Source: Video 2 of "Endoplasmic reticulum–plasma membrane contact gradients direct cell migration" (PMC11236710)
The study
The authors image contact sites between the endoplasmic reticulum (ER) and the plasma membrane (PM) in migrating cultured human cells, and ask how these sites are arranged and whether they matter for migration. Much of the work uses single cells on narrow fibronectin stripes.

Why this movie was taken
It looks at cells moving together as a sheet, in a wound closure (scratch) assay. The cells are human retinal pigment epithelial RPE-1 cells stably expressing two markers, with no drug or knockdown mentioned. MAPPER–mVenus (green and yellow; dimmer signal looks blue in the frames, probably a colour scale) is anchored in the ER and reports places where the ER lies within about 25 nm of the PM. mTurquoise–CAAX (magenta) marks the PM. Single panel: the scratched, mostly empty area is at the top and the cell sheet below. The paper calls cells at the edge leaders and those behind them followers. Confocal imaging, one frame every 12 min for 6 h; the scratch was made at time 0 and the clock is printed in minutes. Scale bar 20 µm.

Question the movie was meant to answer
How are ER–PM contacts distributed within cells during wound closure, does this change over time, and does it differ between leader and follower cells?

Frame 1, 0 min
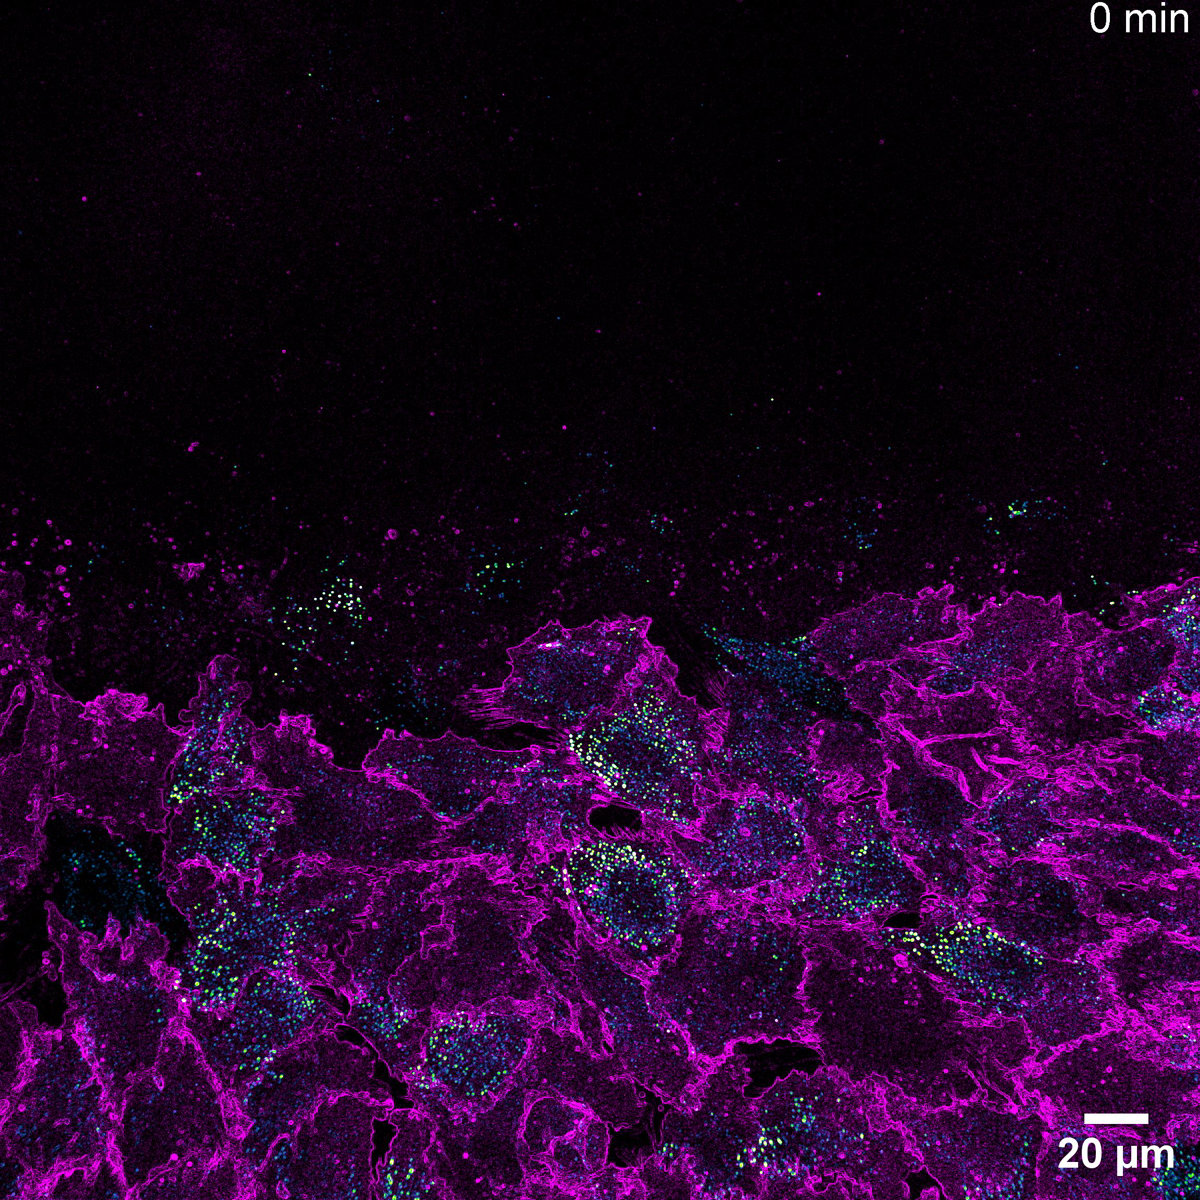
Right after the scratch, this RPE-1 sheet has a free edge but has not yet organised into a migrating front. In each cell, tether proteins hold patches of cortical ER close to the PM. In other systems, these contacts support lipid exchange and calcium entry, and let ER-bound enzymes act on PM proteins. A migrating cell must keep its front and rear biochemically different, so the experiment asks whether contacts become unevenly distributed as cells polarise, and whether leaders and followers differ.

CAAX outlines an irregular margin with ruffled borders and, in places, thin strands that are probably retraction fibres, but no broad lamellipodia extending into the gap. MAPPER marks contacts as discrete puncta. Some cells carry their brightest puncta toward the cell margins, around a dimmer middle, and several are lopsided: one follower is brighter on its wound-facing side, another on a lateral side. I see no shared front–rear pattern yet. Expression varies widely and a few MAPPER-positive cells show almost no CAAX, so weak signal need not mean few contacts. Clusters of MAPPER puncta in the gap, without a clear PM outline, are probably remnants of torn cells and should not be counted as leaders.

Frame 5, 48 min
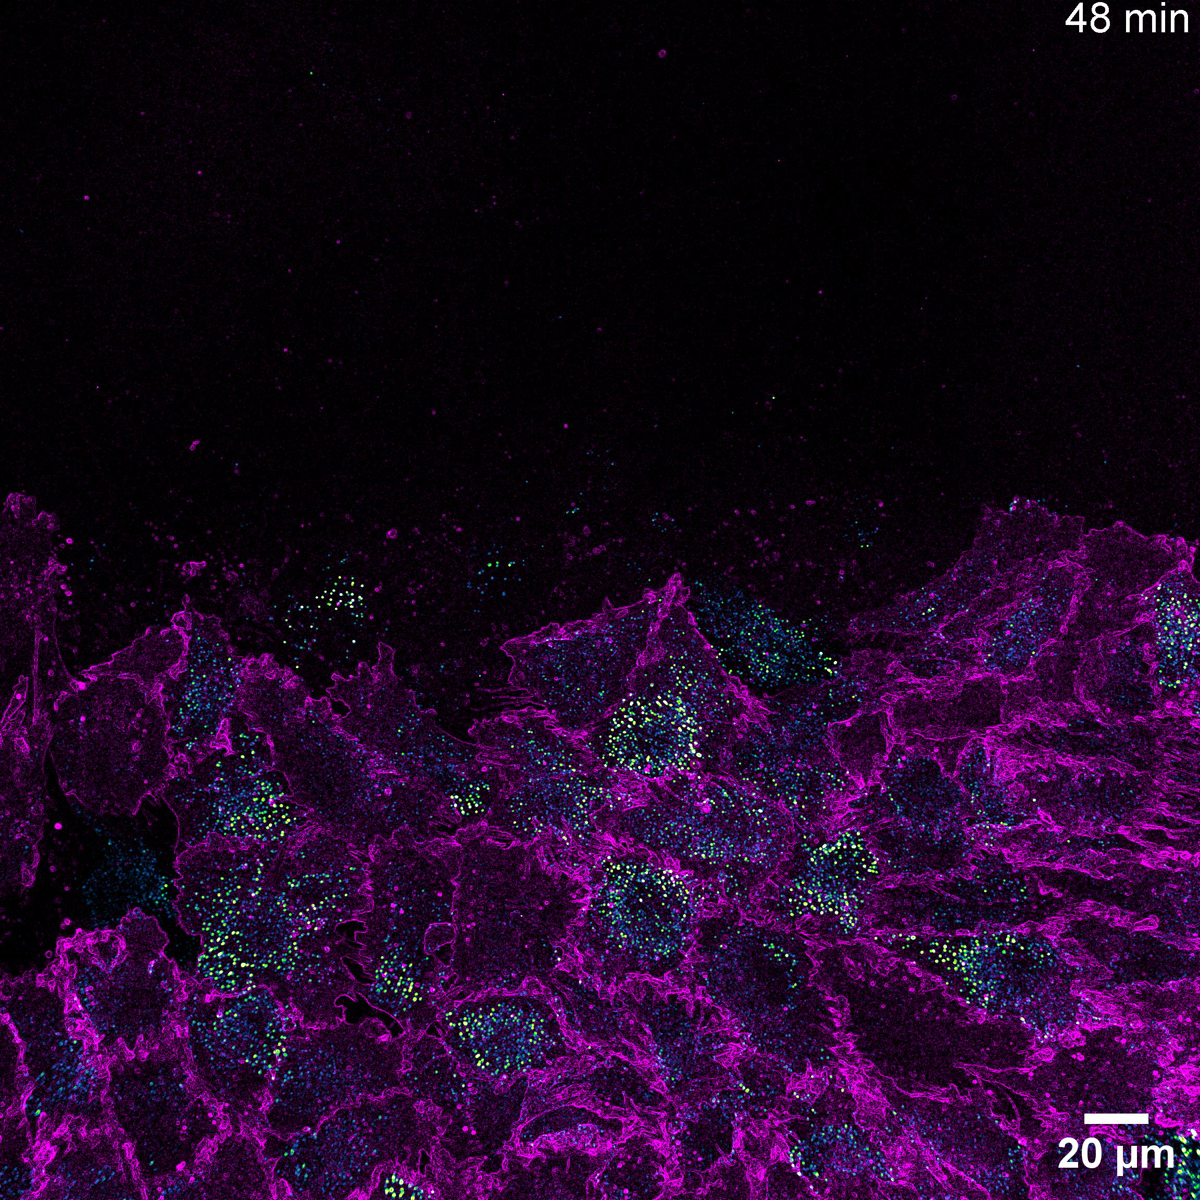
Over these 48 minutes the sheet starts to migrate, unevenly. CAAX shows the strongest advance in a group of neighbouring leaders on one flank, which spread roughly 25 µm into the gap, probably by Rac- and Arp2/3-driven actin growth. Small openings between followers also close as neighbours spread into them.

Contacts begin to align with this polarity in some front cells. The brightly labelled cell that began just behind the margin now appears to reach a pointed front between its neighbours: MAPPER is sparse in that protrusion and dense in the body and rear. The nearly CAAX-negative edge cell now has its brightest puncta at its trailing end. Contacts may be lost from, or slow to enter, fresh protrusions because ER lags behind the advancing membrane; these frames cannot separate those.

Followers show no common axis: one keeps a laterally biased cluster, while another has gone from wound-facing enrichment to a more even ring. The largest cluster of puncta in the gap has stayed put, supporting its identity as a remnant.

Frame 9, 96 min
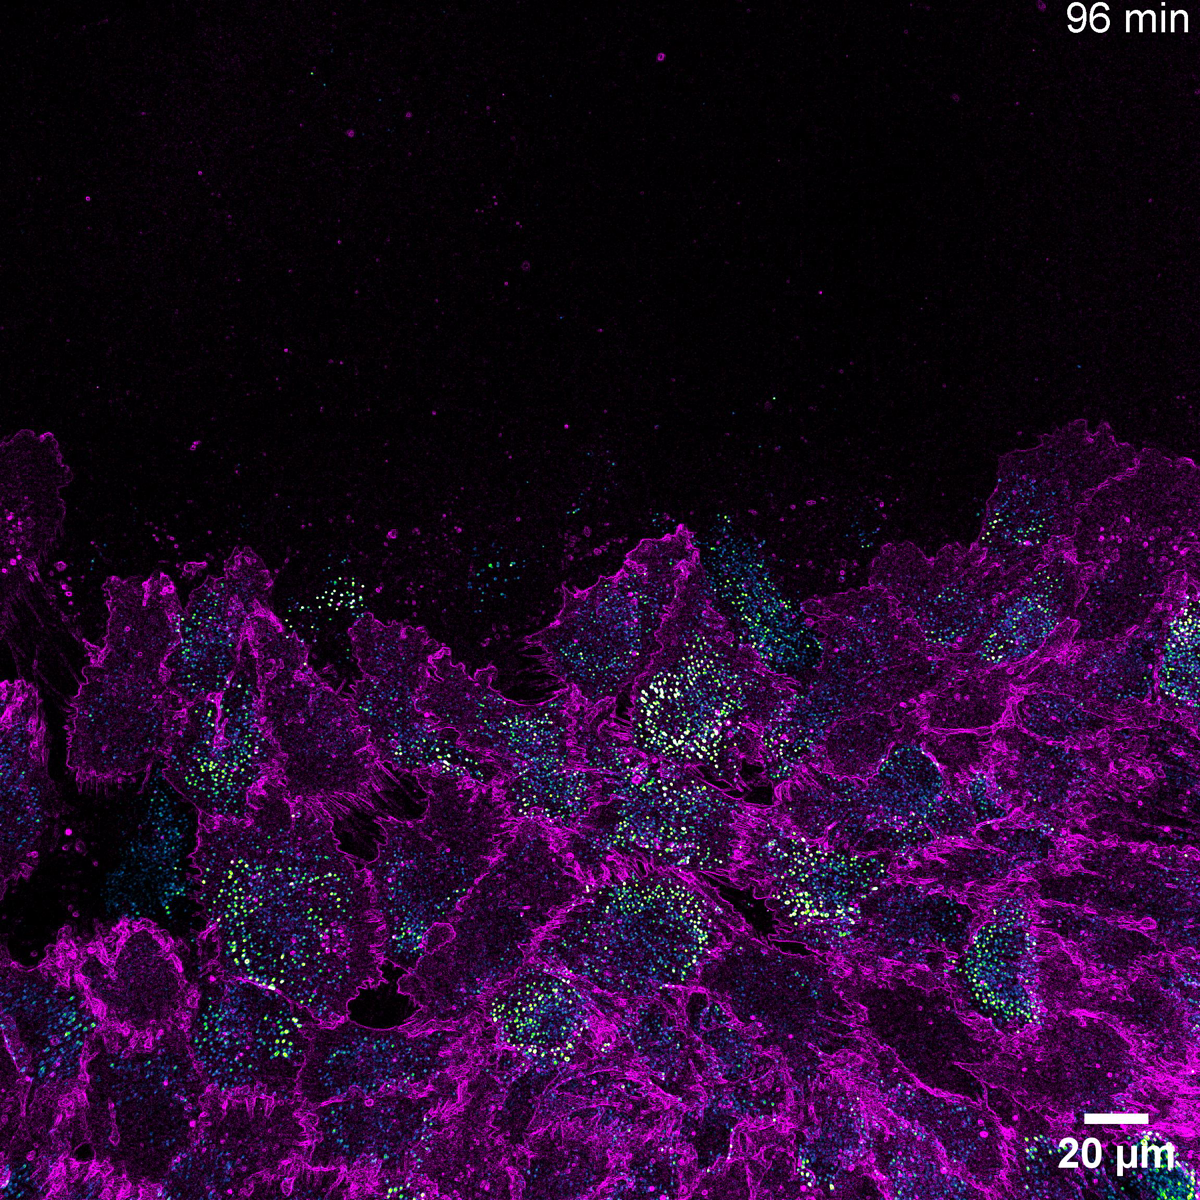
The sheet now advances along most of its edge, and this pulls on the cells behind. On the fastest flank, leaders gain roughly another 25 µm, while the pointed central front gains about 15 µm. Several openings appear or widen between followers, some spanned by CAAX-positive strands that are probably retraction fibres, so the earlier closure of such openings was local and did not continue everywhere. Neighbours are probably moving apart faster than protrusions fill the spaces.

Front-sparse contacts persist in the central leader: its MAPPER puncta become larger and brighter in the body and rear, yet few enter the tip. A flank leader likewise carries puncta behind a broad, nearly MAPPER-free lamella. The CAAX-poor edge cell elongates toward the gap and holds this asymmetry: MAPPER in its rear third is about 1.7 times that in its front third, although its brightest puncta now extend into the middle of the body as well as the rear.

Followers begin to tilt the same way on average from about 72 min, with contacts thinner toward the wound and denser behind, but single cells differ widely. One withdraws a contact-rich tail and keeps a crescent on that side, suggesting contacts mark its retracting end. Another strengthens its wound-facing and lateral rim, while its neighbour concentrates puncta toward its rear.

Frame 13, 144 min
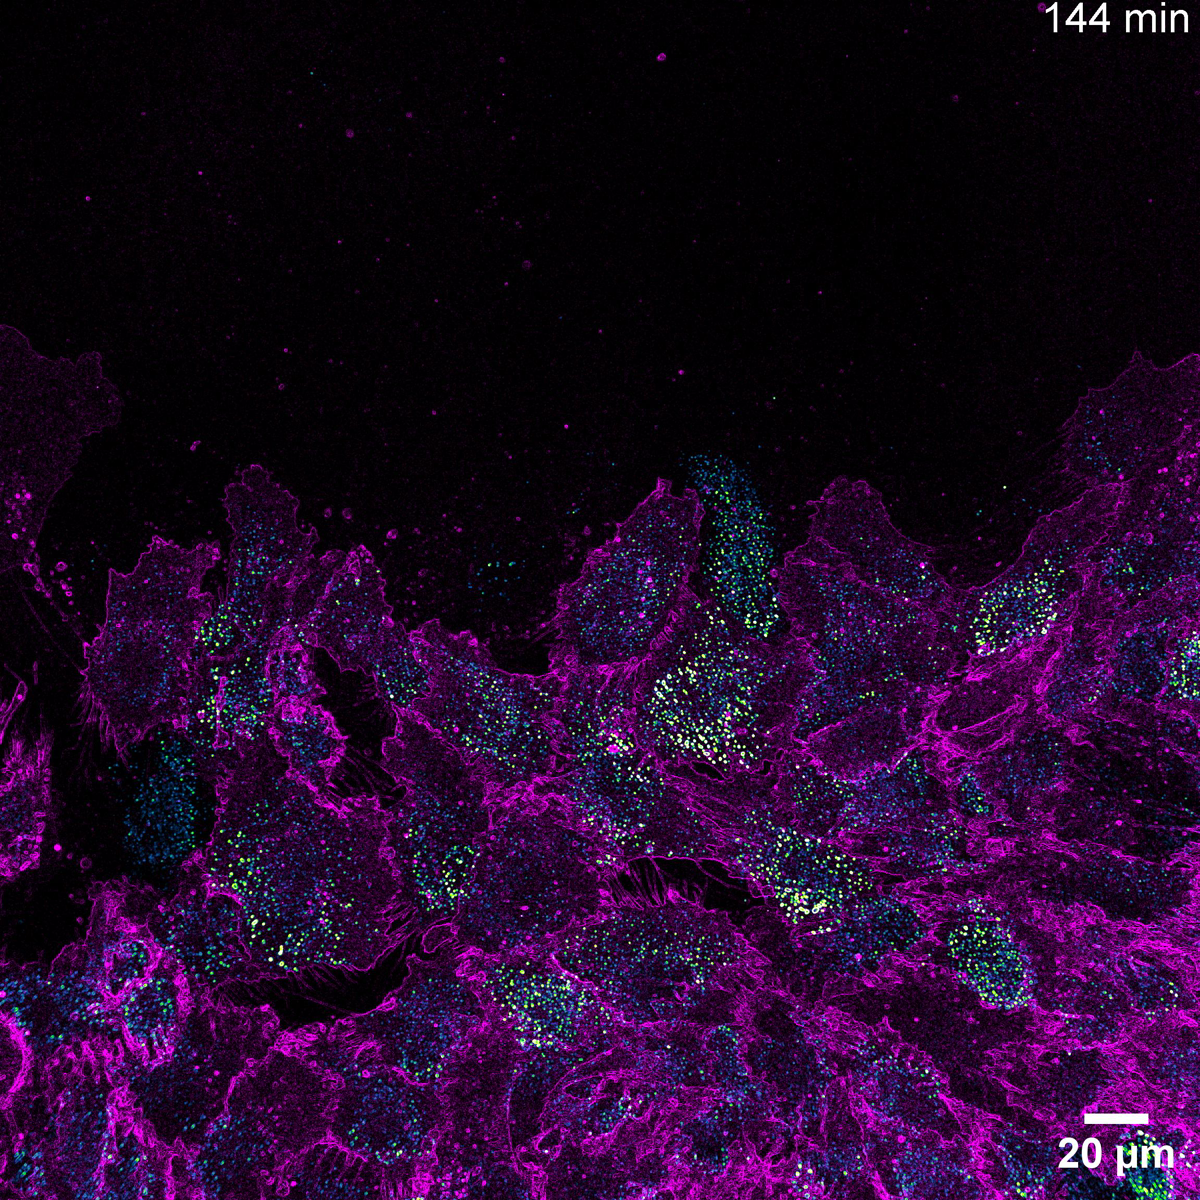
Front–rear contact polarity now shows plainly in followers. The large follower with a ring of MAPPER spreads toward the wound, and its new front stays contact-poor while the brightest puncta settle along its trailing side. As that side retracts, a space strung with retraction fibres widens behind it. Its neighbour also concentrates contacts rearward, and across the followers the average rearward tilt is stronger than before. The CAAX-poor leader sharpens its rear bias as it advances: the share of its rear third covered by bright MAPPER roughly doubles. Front depletion still fits either ER lag or contact loss.

The flank leaders gain about 20–35 µm with sparse contacts in their lamellae. The bright central cell now sits behind its neighbours' fronts.

Two cells, one just behind the margin and one deeper beside the persistent opening, retract, then each resolves into paired lobes, probably daughters after mitosis. The first leaves fibres across an adjoining opening, so rounding, not only neighbours moving apart, helped create that space. MAPPER is clearer in these pairs than in their parents, perhaps as contacts return with spreading.

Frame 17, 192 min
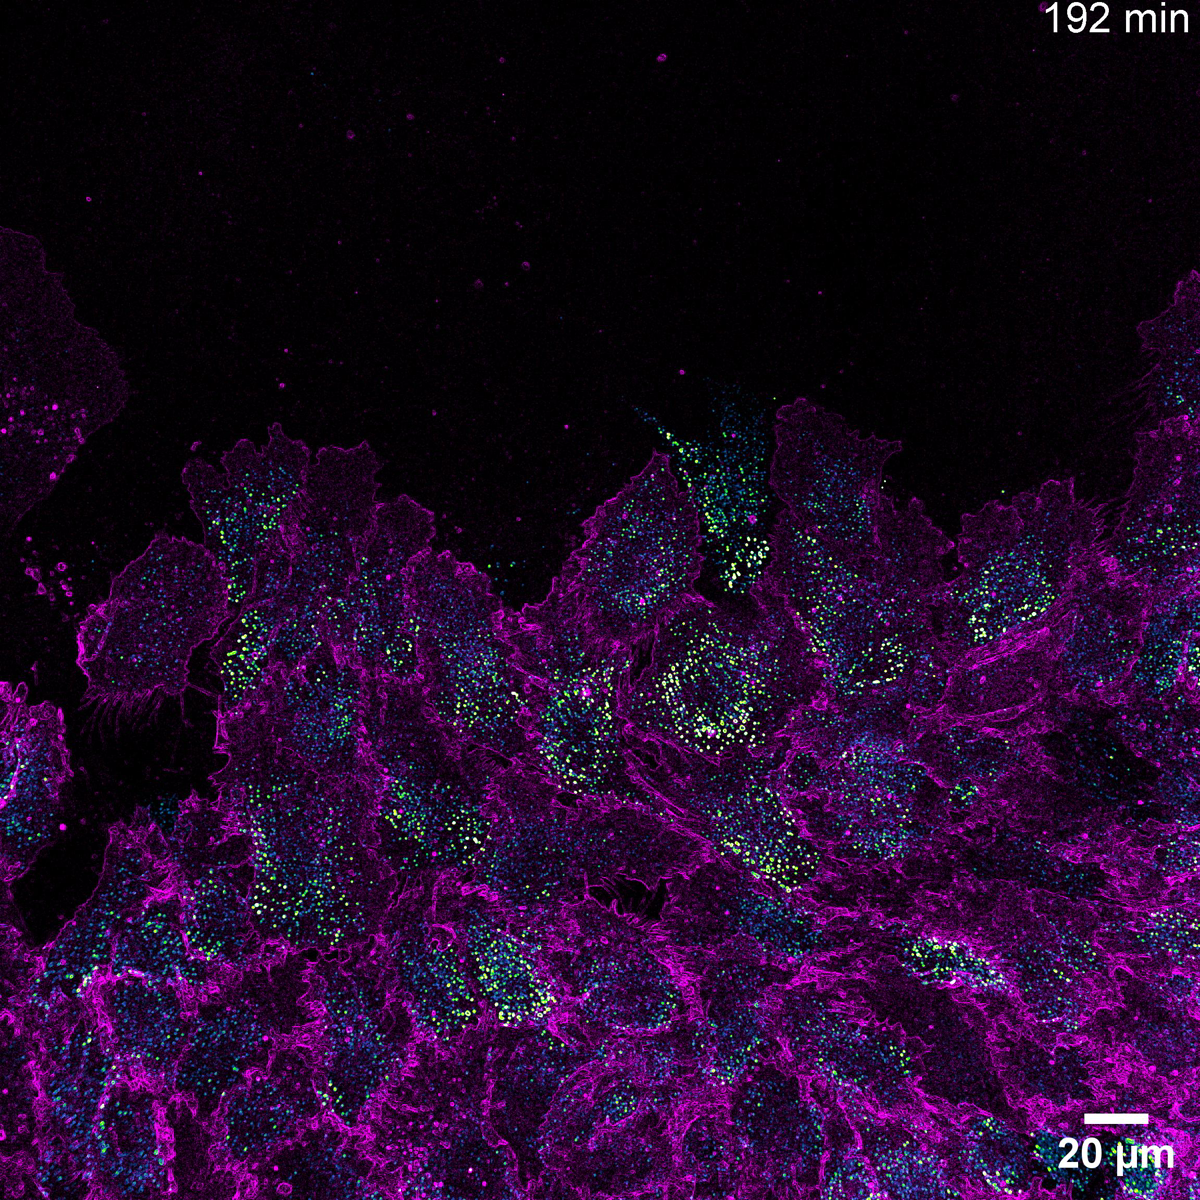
The sheet is now closing up behind its leaders while rear-weighted contacts become more common among followers. The outer flank leaders gain a further 25–30 µm, and cells behind spread into the space trailing the large follower, mostly filling it by 168 min. Two other openings close or shrink, so rear cells are now largely keeping pace, though a fibre-strung space persists behind one leader.

The CAAX-poor leader holds its polarity: its front fans out with dim MAPPER while large, bright puncta gather in a narrowing tail. A thin side branch also carries puncta, so ER can reach at least some extensions, which argues against simple ER lag everywhere. Several followers keep their brightest contacts rearward. The bright central cell, now enclosed by neighbours, rearranges them into a ring, still strongest behind, around a dim, probably nuclear, region.

The paired cells respread with abundant puncta, supporting division followed by contact rebuilding. The CAAX-negative cell in the persistent opening loses about two thirds of its MAPPER signal. Its puncta dim at 156–168 min while the patch is still broad, and only then does the patch shrink. Contact loss before mitotic rounding would do this, as would the cell detaching or being overrun; with no membrane marker these cannot be separated yet.

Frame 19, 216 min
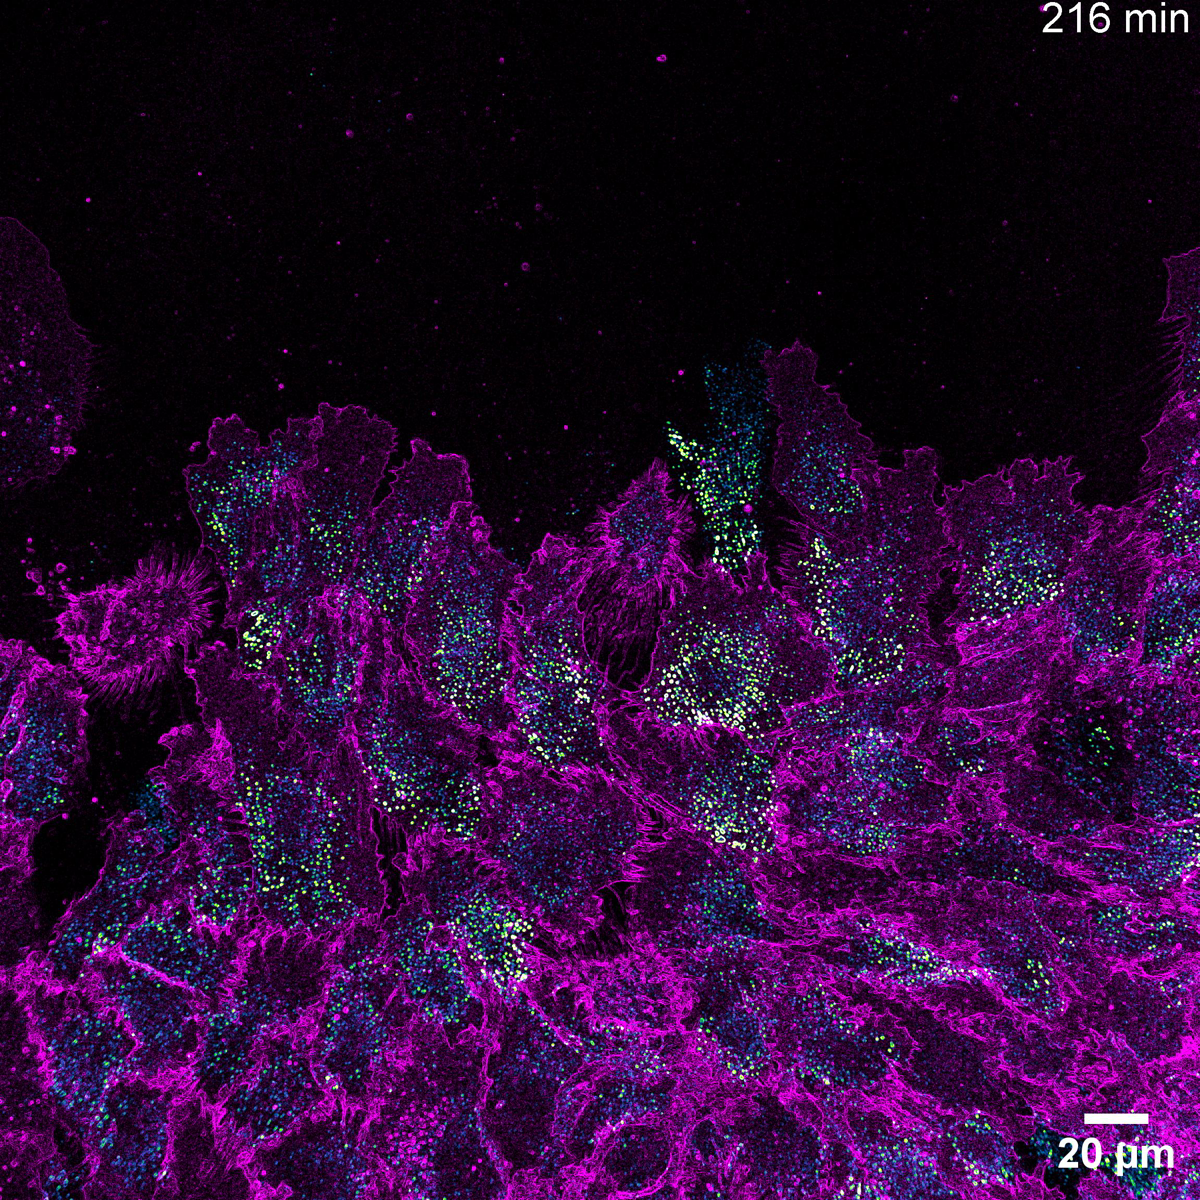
Several cells drop out of the advance while their neighbours keep going. The edge cell beside the persistent opening and a leader next to the CAAX-poor cell shrink mainly between 204 and 216 min, ringed or trailed by retraction fibres, and a follower deeper in the sheet compacts too. This is probably mitotic rounding. In that leader contacts go first: at 204 min its MAPPER has halved while it is still mostly spread and its CAAX is unchanged, and only at 216 min does CAAX become dense. Membrane lifting out of focus therefore cannot easily explain the whole loss. In HCT116 cells, MAPPER-marked contacts are also fewer at metaphase than in interphase (PMC12244557). No daughters of these cells are visible yet. The leader's withdrawal opens a fibre-strung space behind it.

Beside the persistent opening, the CAAX-negative patch that had almost vanished reappears by 216 min as a faint, two-part cluster, so that cell had not been lost.

Elsewhere polarity holds. The large follower pushes a nearly contact-free lamella roughly 20 µm toward the wound while its puncta stay in the body and rear, so followers build this asymmetry too. The CAAX-poor leader gains about 13 µm; its side branch shortens and its puncta become denser and brighter, supporting contact enrichment in retracting regions, though crowding could contribute.

